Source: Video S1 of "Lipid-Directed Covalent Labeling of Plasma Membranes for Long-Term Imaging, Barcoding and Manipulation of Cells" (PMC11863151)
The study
The authors make dyes called MemGraft, in which a cyanine (Cy3 or Cy5) carries a low-affinity membrane anchor and a reactive group. The anchor is meant to hold the dye briefly at the lipid surface so that it can bond covalently to nearby membrane proteins. They test these dyes on living cultured cells and compare them with other labels.

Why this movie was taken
It belongs to the tests of the dye in growth medium containing serum. Live U87 cells (a human glioblastoma line) were stained with MemGraft-Cy3, whose activated ester reacts with amino groups, and then filmed at 37 °C and 5% CO2. There is one panel and one channel: green is Cy3 fluorescence, shown in false colour. The paper describes a camera-based fluorescence microscope with a 40× oil objective for video work. The printed clock runs from 0 to 180 min; with 181 frames this is about one frame per minute. Scale bar 50 µm. The dye concentration for this movie is not stated.

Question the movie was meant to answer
How do the label and the cells look and behave over hours of repeated imaging in serum-containing medium?

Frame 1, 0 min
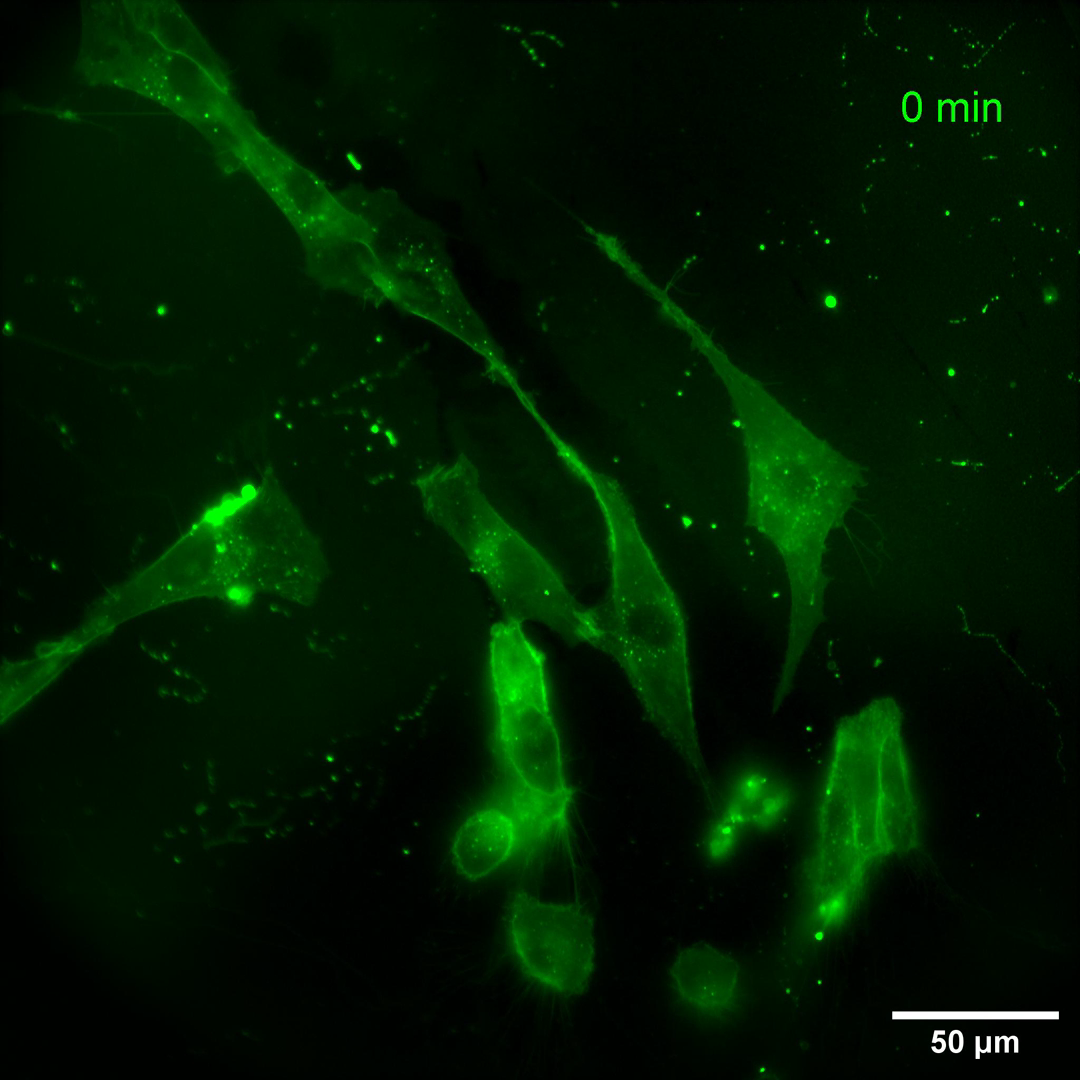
U87 glioblastoma cells crawl by pushing out actin-driven protrusions at the front and detaching at the rear, while their plasma membrane is continually internalised by endocytosis and partly recycled. MemGraft-Cy3 should be bonded to amino groups on proteins at that surface, so its signal follows labelled proteins, wherever the cell carries them, rather than lipid. The experiment asks whether the label stays with cells, and whether they keep moving and holding their shape, through three hours of repeated illumination in serum-containing medium.

At the start, the surface is well labelled: cell margins, thin processes and the borders between touching cells are outlined, and nuclei stay dark. Several cells already hold puncta clustered beside the nucleus, probably endosomes filled between staining and the first frame. Most cells are spread and spindle-shaped with long tails, as expected of migratory glioma cells. A few are compact or rounded, with fine fibres reaching the substrate; they look brighter partly because widefield imaging sums their thickness. One still frame cannot say whether they are dividing, retracting or stressed. Beaded tracks on the bare substrate are probably membrane left by cells that migrated earlier, including retraction-fibre remnants or migrasomes. The intense clumps on the cell at the left may be adherent debris or dye-protein aggregates.

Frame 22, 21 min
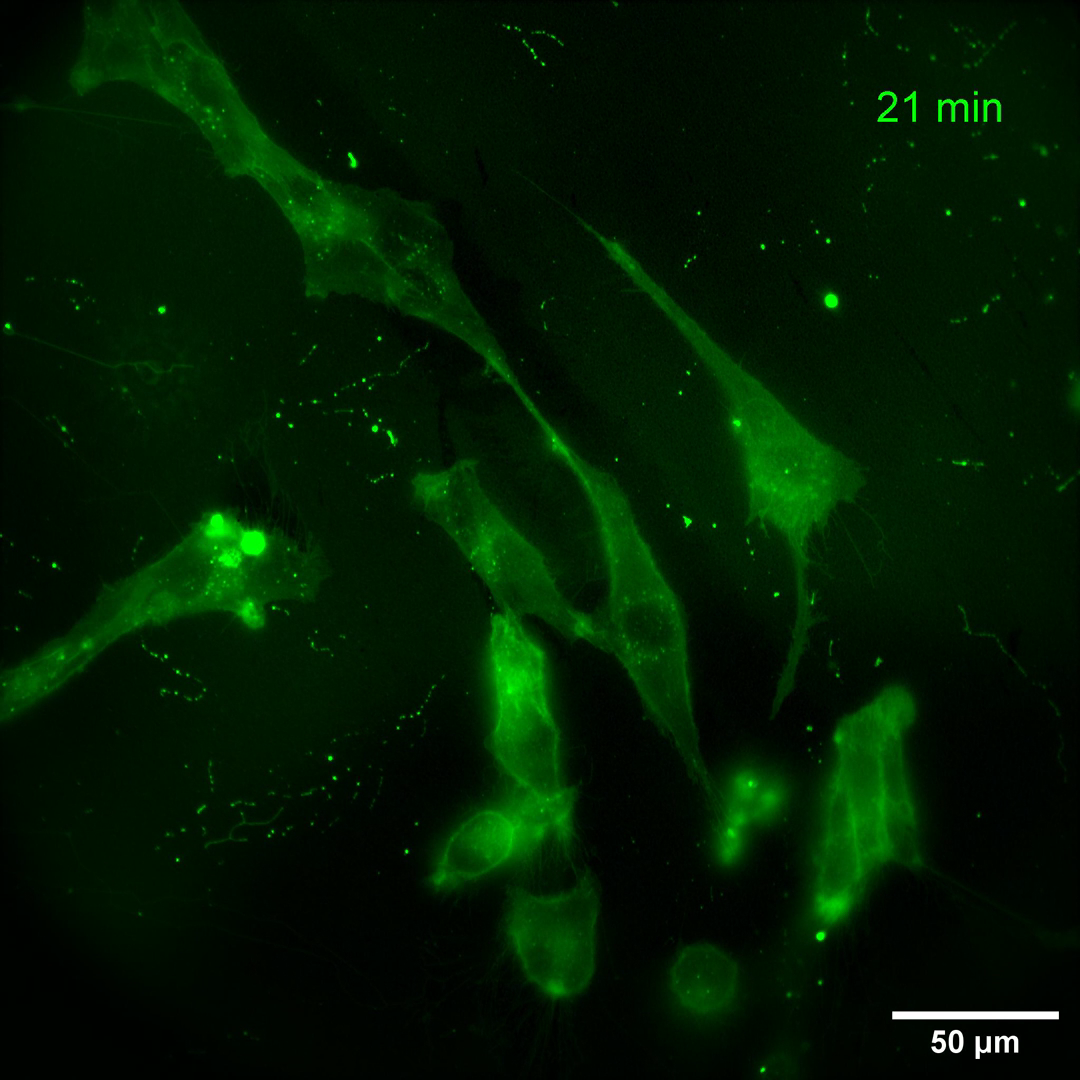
The cells are remodelling their adhesions and edges rather than travelling far. The cell carrying the intense clumps draws in its broad front: a patch brightens at the front edge by 4 min, probably a ruffle, and separate puncta lie there by 7–10 min, possibly macropinosomes. The upper corner stays spread until 16 min, begins to tear free at 17 min and has pulled back by 18 min, leaving fine retraction fibres where adhesions still hold. Actomyosin contraction outpacing protrusion would explain this, and the speed suggests that adhesions along this edge gave way together. The clumps break into rounder bodies and move inward with the margin, so they are coupled to this cell, although widefield imaging cannot say whether they are outside or inside it.

The triangular cell similarly thins the base of its lower process, while the rounded cell beside the bright column extends a short point, so contraction is not universal. Beaded tracks stay fixed, supporting deposited membrane. Cy3 still marks edges and new fibres, showing that labelled proteins follow the reshaped surface.

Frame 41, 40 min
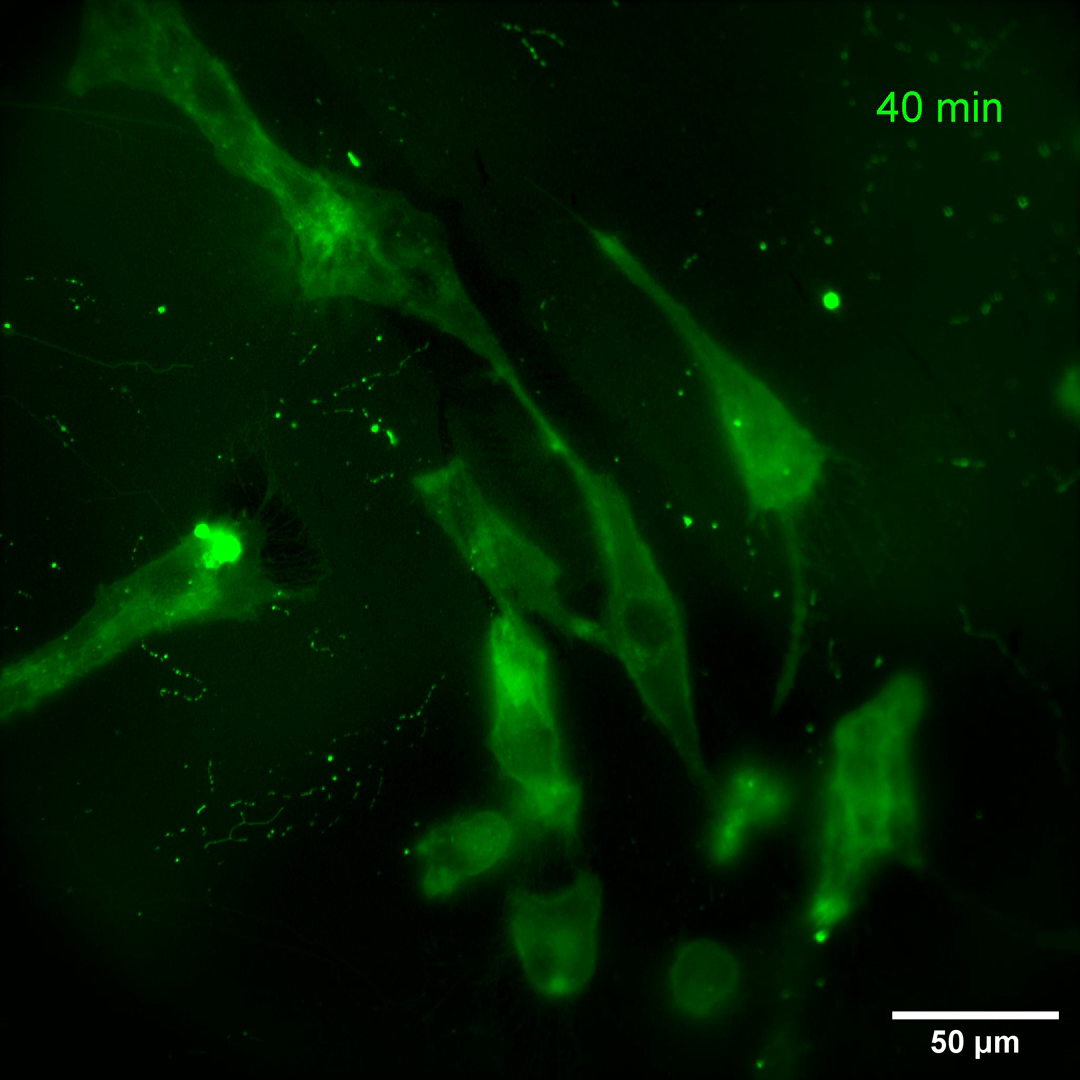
The clump-carrying cell keeps contracting at its front, now more slowly. The bright lobe at its lower front corner shrinks away between 21 and 30 min, and the margin between the corners pulls back into a concave edge. Retraction fibres span the vacated ground, and the lower corner persists as a spike, so adhesions there probably still resist actomyosin tension. That ground is darker than the surrounding substrate, perhaps because the cell shielded it from the amine-reactive dye during staining. The clumps look like one large mass, but focus is drifting toward the substrate, so true gathering is unproven.

The rounded cell beside the bright column turns its point into an active front: lobes ruffle out by about 25 min and two corners span the edge by 33–35 min. From about 36 min the column's lowest cell draws in the hazy arm that bridged to it, and a gap is opening between them by 40 min, probably cortical contraction as this cell loses adhesion.

The triangular cell also draws in its broad side corner, leaving faint fibres, while its lower process stays anchored.

A hazy bright patch lies over bare substrate at 39 min and over the upper cell chain at 40 min, so it is material floating above the cells, not their membrane. Fewer puncta and softer outlines do not establish endosome or label loss, because of the focus drift.

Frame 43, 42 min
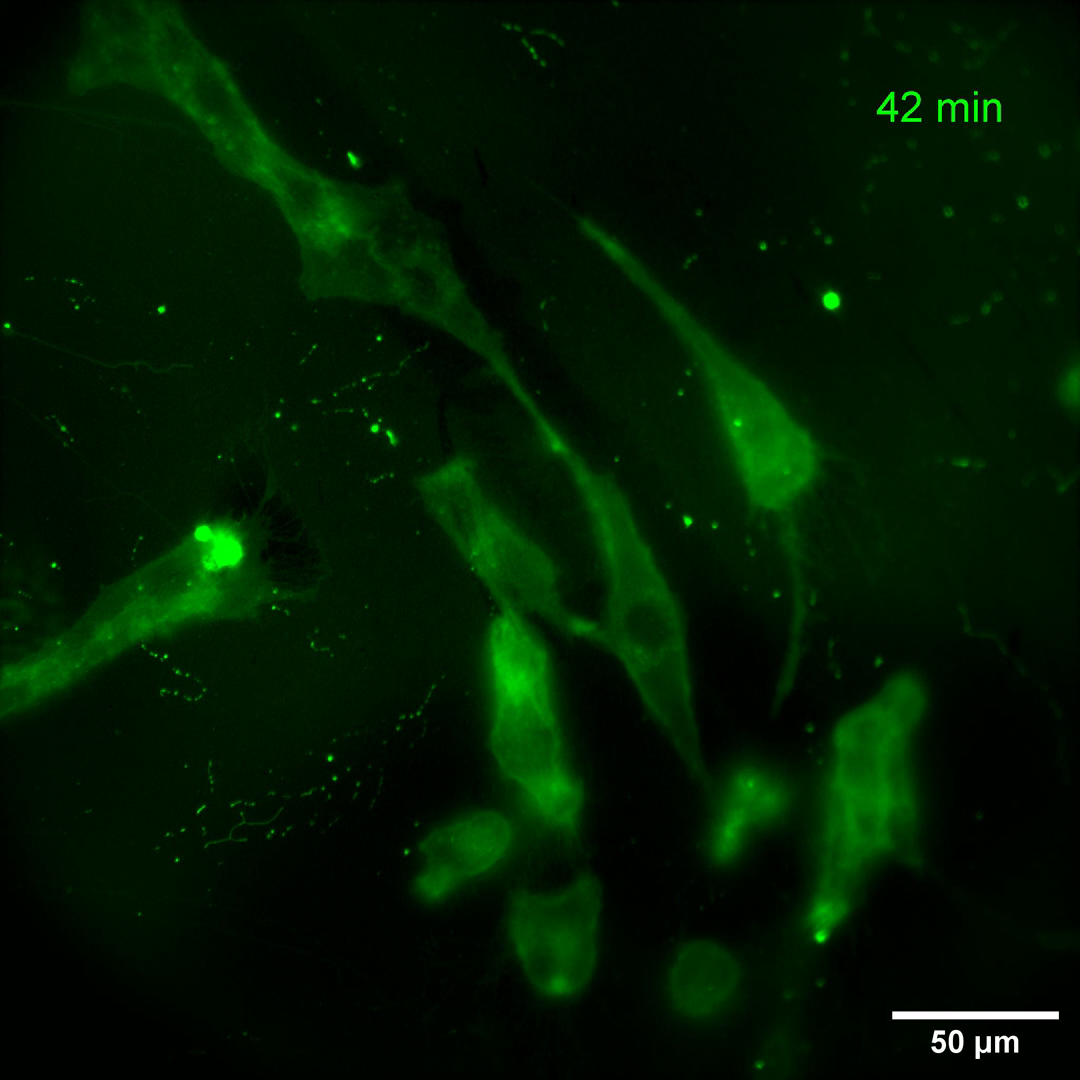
The column's lowest cell goes on withdrawing from the rounded cell beside it: the hazy arm that bridged them keeps shrinking from 40 to 42 min, and the two cell bodies now stand apart. Loss of adhesion followed by cortical contraction would explain this; in other cells, partial loss of adhesion is enough to trigger rounding outside mitosis [PMC10165398].

The material that passed over the upper chain keeps moving. By 41 min it has left the chain and appears as faint defocus rings over bare substrate, and by 42 min similar rings lie near the clump-carrying cell's trailing side. That is about 70 µm per minute along a nearly straight path, far faster than glioma cells crawl. It is probably a labelled fragment or detached cell carried above the focal plane by medium flow. The chain's cell borders, puncta and lower margin are intact beneath it.

The triangular cell may be advancing: its upper process thickens several micrometres along a pre-existing fine fibre, mostly by 42 min, while its broad rear draws in slightly. Cytoplasm may be filling an already anchored extension.

The clump-carrying cell hardly changes; its clumps and retraction fibres persist, suggesting that its rapid contraction has paused.

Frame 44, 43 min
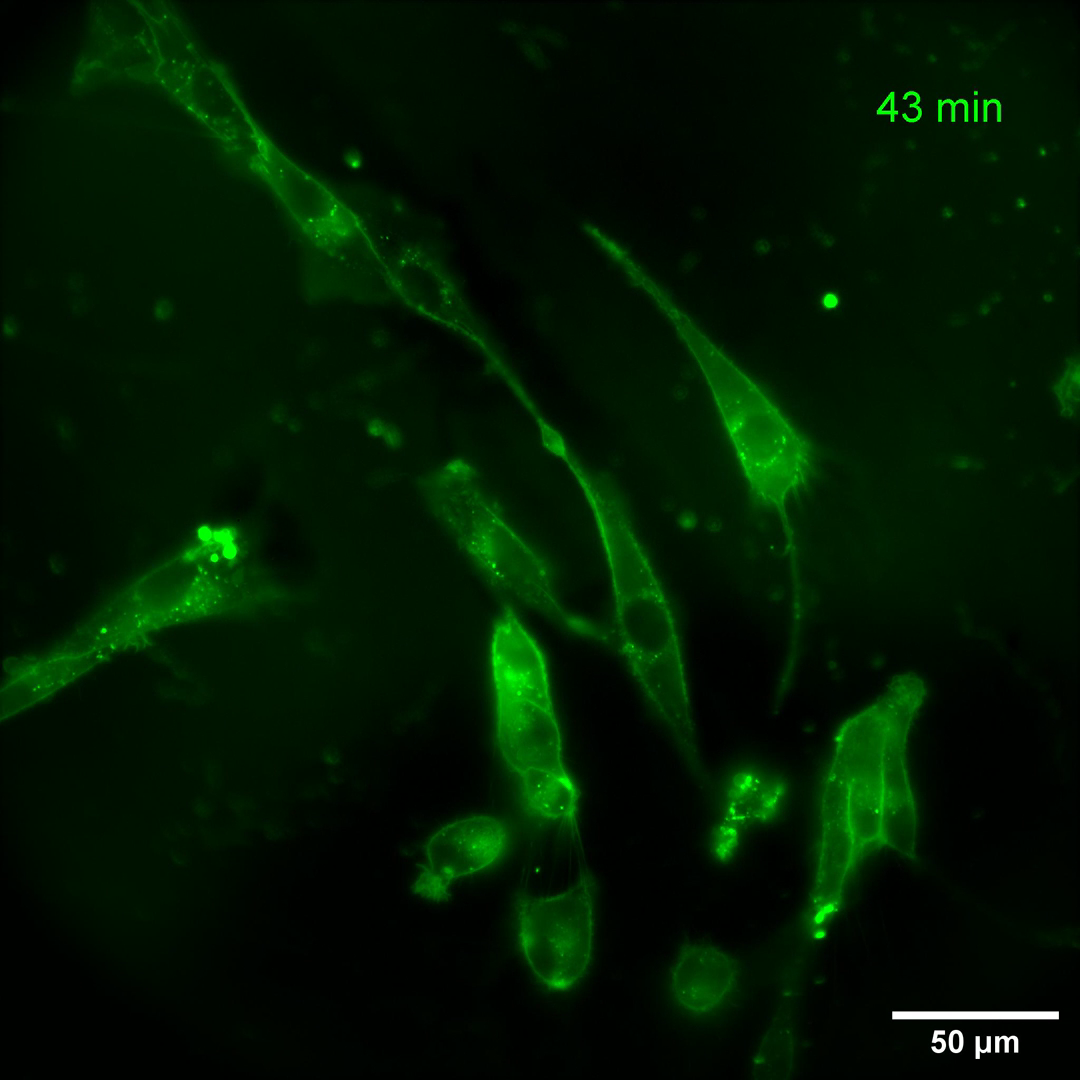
The focal plane has moved from the substrate up into the cell bodies, so deposited tracks blur while borders and puncta sharpen everywhere at once, and little of this minute's change is biological. Labelled protein is still at the surface after 43 min, tracing cell margins and the contacts that divide the bright column into at least three cells. The lowest of these is now seen as a compact, nearly round cell clear of its rounded neighbour, the outcome of the withdrawal over the last few minutes. Puncta near dark nuclei in the chain, triangular and clump-carrying cells are probably endosomes or lysosomes holding internalised label; their softness earlier was not loss, but their reappearance is not a burst of uptake.

The height change also separates structures. Fibres joining the column to the cell below are now sharp, so they probably hang above the substrate as tethers left when the cells pulled apart, whereas the clump-carrying cell's retraction fibres fade, consistent with lying on it. The clumps stand at cell-body height and are several distinct spheres.

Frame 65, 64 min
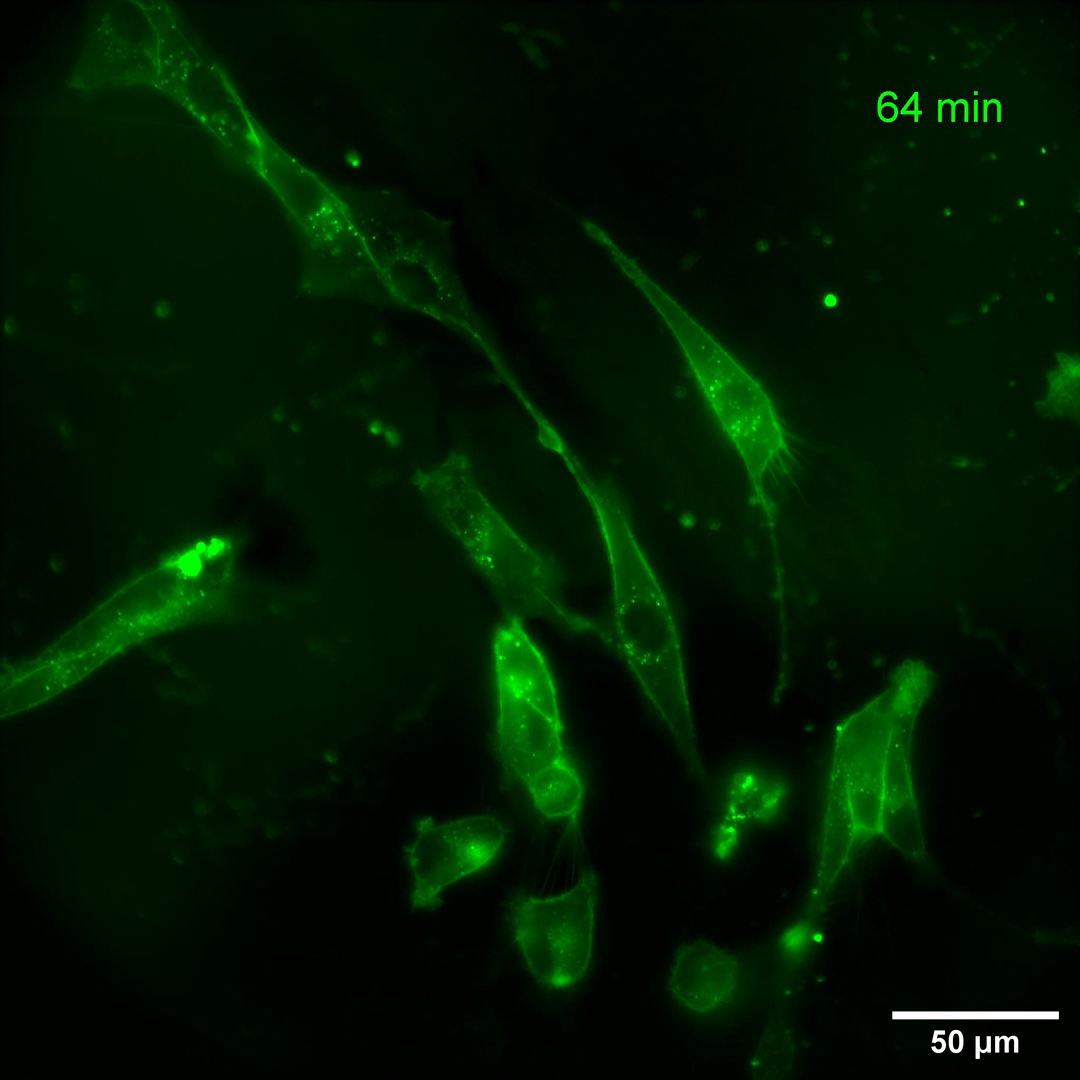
Several cells are now polarised, with active ruffling at one end and contraction at the other. The rounded cell beside the bright column keeps working its two-cornered front: the lower corner bears a large folded ruffle at 43–46 min, lobes rise and fold at the upper one within minutes after that, and both corners span a wide, ragged edge at 64 min. This fits Rac- and Arp2/3-driven actin assembly, probably with adhesions at the corners. The cell just above the column also ruffles at its far end, shifting activity between corners.

The triangular cell pulls its rear forward by several micrometres, leaving side retraction fibres. Its tail straightens around a nearly fixed tip, so contraction is working against a retained adhesion. Its leading tip has not advanced, which weakens my filling-extension idea.

The clump-carrying cell resumes narrowing; its spheres crowd together and begin to move inward at an unchanged focus, so this gathering is real. The lowest cell of the column, already compact at 43 min, becomes rounder, but division is unproven. Labelled edges and puncta persist, so an hour of imaging has not stopped motility.

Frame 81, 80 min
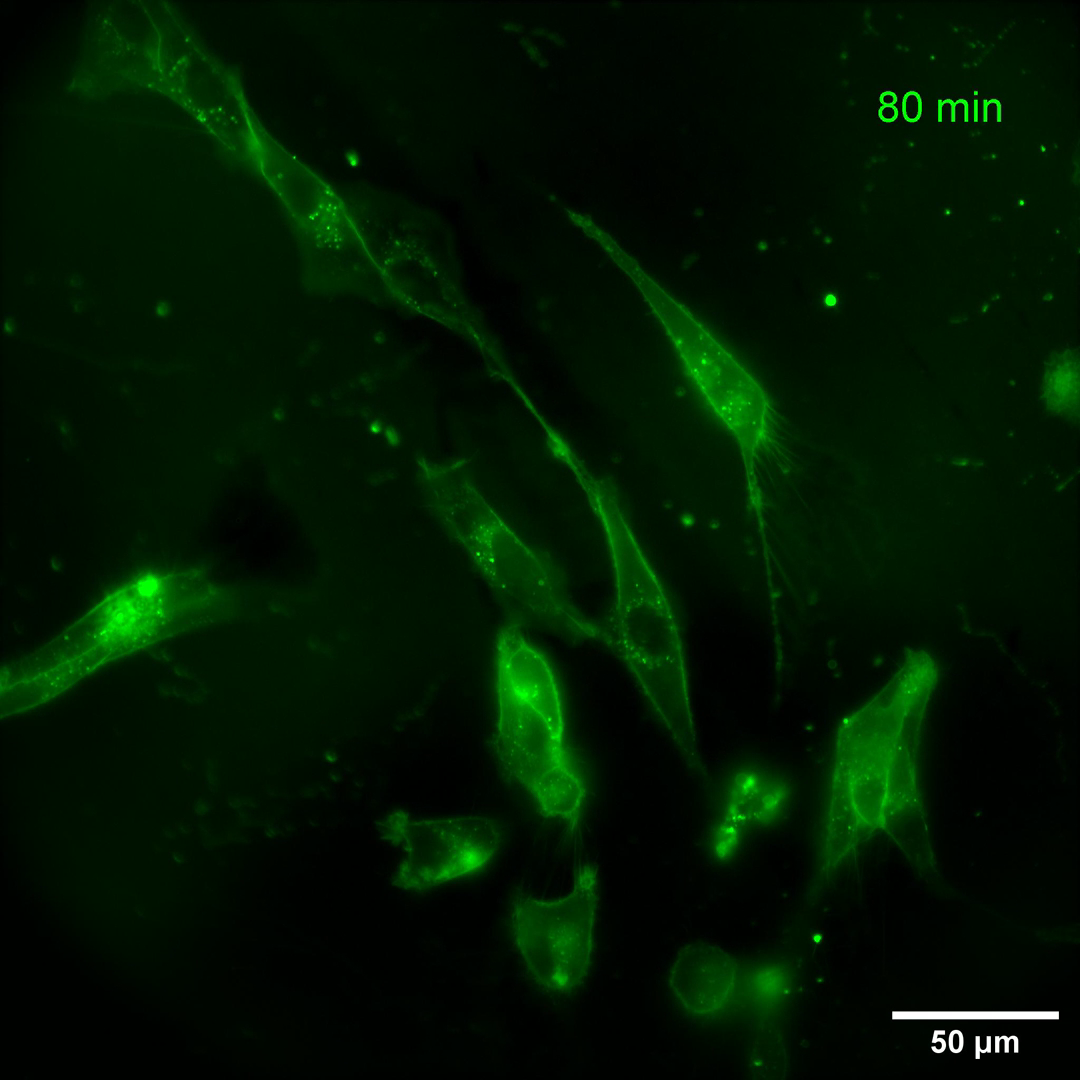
The clump-carrying cell suddenly lets go of its upper front corner and its bright cargo goes with it. Between 64 and 66 min the corner recoils by about 10 µm, leaving a spray of short retraction fibres, and in the same two minutes the spheres jump more than 10 µm inward. The lower front edge only creeps back, by about 6 µm over the whole interval. Adhesion failure under actomyosin tension would explain the recoil, with the cargo pulled along by attached cortex and cytoplasm. From 67 min the mass loosens into many puncta, and one large sphere remains at 80 min. If the spheres had been internalised, endosome fission and dynein-driven transport would explain this; break-up of surface aggregates remains possible.

The triangular cell is now truly migrating: its leading tip gains about 6 µm and its body follows, while the tail tip remains anchored. This revives the advance I had doubted at 64 min.

The rounded cell beside the column shifts protrusion from its lower front corner to its upper one, which extends by 80 min while its rear stays put, so the corners probably compete for actin assembly.

Below the right-hand cluster, a bright body glides steadily away from it, about 16 µm at 1 µm/min, and blurs as it goes. That pace fits a cell body or cytoplasmic bulge moving along a raised process better than elastic recoil.

